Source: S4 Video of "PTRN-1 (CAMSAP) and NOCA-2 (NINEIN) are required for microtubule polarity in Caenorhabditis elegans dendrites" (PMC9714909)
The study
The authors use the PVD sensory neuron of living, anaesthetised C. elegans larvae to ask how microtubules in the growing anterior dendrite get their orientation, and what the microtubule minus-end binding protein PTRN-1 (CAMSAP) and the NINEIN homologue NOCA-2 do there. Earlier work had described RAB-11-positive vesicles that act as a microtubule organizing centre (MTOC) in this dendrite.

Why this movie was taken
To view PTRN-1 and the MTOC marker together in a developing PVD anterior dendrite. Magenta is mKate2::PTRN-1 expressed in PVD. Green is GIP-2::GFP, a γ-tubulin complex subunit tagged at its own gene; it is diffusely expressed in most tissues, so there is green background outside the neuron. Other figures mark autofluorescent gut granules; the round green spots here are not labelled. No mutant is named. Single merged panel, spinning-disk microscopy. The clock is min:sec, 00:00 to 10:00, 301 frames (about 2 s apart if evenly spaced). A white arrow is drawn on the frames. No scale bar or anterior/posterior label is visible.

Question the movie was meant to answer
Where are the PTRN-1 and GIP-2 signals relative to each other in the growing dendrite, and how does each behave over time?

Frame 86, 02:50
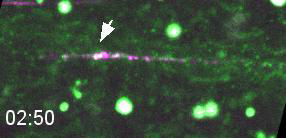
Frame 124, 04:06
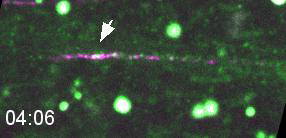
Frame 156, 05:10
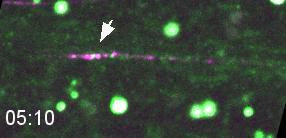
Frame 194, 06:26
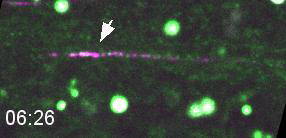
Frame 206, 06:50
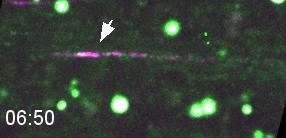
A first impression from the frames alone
PTRN-1 fills in tipward before γ-tubulin steps into the same region. Frames: PTRN-1 is short and compact around the GIP-2 cluster at about 02:50. It then fills in on the tip side from about 03:16 to 04:30 while GIP-2 holds position. Only later (05:10-05:28 and 06:08-06:24) does the GIP-2 focus step into PTRN-1 whose ends barely shift. Established: PTRN-1/CAMSAP binds minus ends, and the γ-tubulin-carrying vesicles in this dendrite advance in steps. Inference: PTRN-1-held minus ends could be laid down ahead and act as anchor or track for the next MTOC step. That is the reverse order from simple hand-off, in which PTRN-1 takes over ends left behind by γ-tubulin. One cycle in one cell does not establish the order, and focus or brightness redistribution could mimic the steps.

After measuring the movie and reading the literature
Minus-end protein reaches tipward zone before γ-tubulin, once
In one growing worm dendrite, a protein that caps microtubule minus ends filled about a micrometre on the tip side of the γ-tubulin cluster roughly one to two minutes before the cluster moved in, but this clear order was seen once, was absent from a later move in the same film, and says nothing yet about cause.

The cause cannot be tested here: no second cell carries both markers and no mutant film has step timing. The clear order was seen in 1 of 2 scorable moves, in one cell.

In the growing PVD dendrite, γ-tubulin on vesicles nucleates microtubules and PTRN-1 stabilises minus ends. The first reader saw PTRN-1 fill dendrite tipward of the γ-tubulin (GIP-2) focus before that focus moved in.

That order is real in this episode. Just tipward of the block, PTRN-1 nearly triples between frames 92 and 130, while GIP-2 stays near background until about frame 148, then climbs as its focus moves about 1.2 µm by frame 206. The lag of roughly 65-115 s survives five registrations. Bleed-through is negligible, focus shows no jump and the green gain change comes later.

The filling is more mixed than described. A separate tip-side PTRN-1 spot, which also carried GIP-2, moves about 1 µm back toward the soma. Further tipward GIP-2 rises alongside PTRN-1, so the lead covers only about 1 µm. Summed PTRN-1 is nearly constant, suggesting redistribution, but probable bleach correction weakens that.

The evidence on generality is thin both ways. A later move (frames 222-275) has no consistent order, but it reoccupies ground just visited. An early excursion that I first counted against the idea depends on the registration and is withdrawn. My first cross-correlation null is also withdrawn, because the test misses the visible event. Another pairing gives a weak hint for a PTRN-1 lead (p=0.05, at the edge of the lag window, uncorrected).

The source paper plots this event in Fig 4J,K, reads it as comovement and states no order. It raises PTRN-1-stabilised tracks, argues against them and suggests pushing, pulling or sliding. Saltatory GIP-2 steps and transiently stabilised tracks were already described in PMC7375809. What remains new is one timed instance of PTRN-1 first; my searches found no statement of it.

Best reading, an inference at about even odds: PTRN-1 and the vesicles belong to a loosely coupled, fluctuating array, and PTRN-1 happened to spread first. A preparatory role stays open at about one in five for this cell and somewhat less as a general rule. The deciding test is two-channel kymographs over many dendrites, registered to the dendrite itself, with GIP-2 steps aligned to PTRN-1 arrival, plus step timing in ptrn-1 mutants.

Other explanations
1. PTRN-1-held ends ahead act as anchor or track for the next step (~20%). For: ~1-2 min lead, same ~1 µm later occupied, weak +80-frame correlation (p=0.05); ptrn-1 loss affects distal GIP-2/RAB-11 localization mildly alone, strongly with noca-2 (Fig 3F,G). Against: no lead in the other scorable move; authors argue against kinesin-1 transport over CAMSAP-stabilised microtubules. No perturbation.
2. Pushing, pulling or sliding of short PTRN-1-bound microtubules, vesicles following (~20%). For: somaward and tipward PTRN-1 motion, alternatives the authors suggest. Against: no microtubule marker in this movie, and no repeated lag.
3. Minus-end growth of PTRN-1-bound ends (~5%). For: tipward spreading. Against: authors' response in s020 says distal CAMSAP motion is less processive than in the shaft and minus-end growth an unlikely driver.
4. Drift, focus, bleed-through or display artefact alone (<5%). Against: registration, bleed-through, sharpness and width controls.
Hand-off (GIP-2 first) at the separate tip spot is possible: it goes from green/white to magenta by ~frame 110, but global green fading gives the same look.

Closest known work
PMC9714909 (opened, source): same cell and signals, plotted in Fig 4K and read as comovement. Left as new: only the explicit ~65-115 s order, in one event.
PMC7375809 (opened, passages): nearest independent paper. Saltatory GIP-2 advance with pauses and aggregation/dispersal; RAB-11 movement tied to transiently stabilised (~10 s) plus-end-out microtubules as kinesin-1 tracks. Same: stepping and the stabilised-track idea. Differs: no PTRN-1 imaging in the passages read; shorter time scale.
PMC10940162 (opened, passages): CAMSAPs bind γ-TuRC-attached ends; CAMSAP2/3 release them, in vitro. Differs: nucleation first.
PMC3932522, PMC4943857 (not opened; abstracts in searches): PTRN-1 puncta stabilise neuronal microtubules; Patronin/Shot foci without γ-tubulin in fly oocytes.
Searches found no paper stating that PTRN-1 precedes γ-tubulin steps.

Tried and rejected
Drift, focus, bleed-through and display rescale as sole cause: rejected. 
Early PTRN-1 excursion (frames 10-55) as a counterexample: withdrawn. With granule registration PTRN-1 rises and the GIP-2 focus moves 102 to 98 px by frame 60; without it there is no rise and the focus stays at 96-97. Granule and shaft drift disagree there, so it is unscorable; my earlier 'no advance' was not safe. 
Cross-correlation null: withdrawn, it misses the visible event. Several pairings were then tried: p=0.05 (centroid vs focus, lag +80), 0.94, 0.45, and 0.055 at zero lag (bands, whole movie); none corrected for multiple tests. 
Shaft-pattern registration: unreliable (r ~0.6). First granule tracker stuck on some granules, replaced. Automatic edge traces jump when the tip spot meets the block, so fixed-position rise times were used.

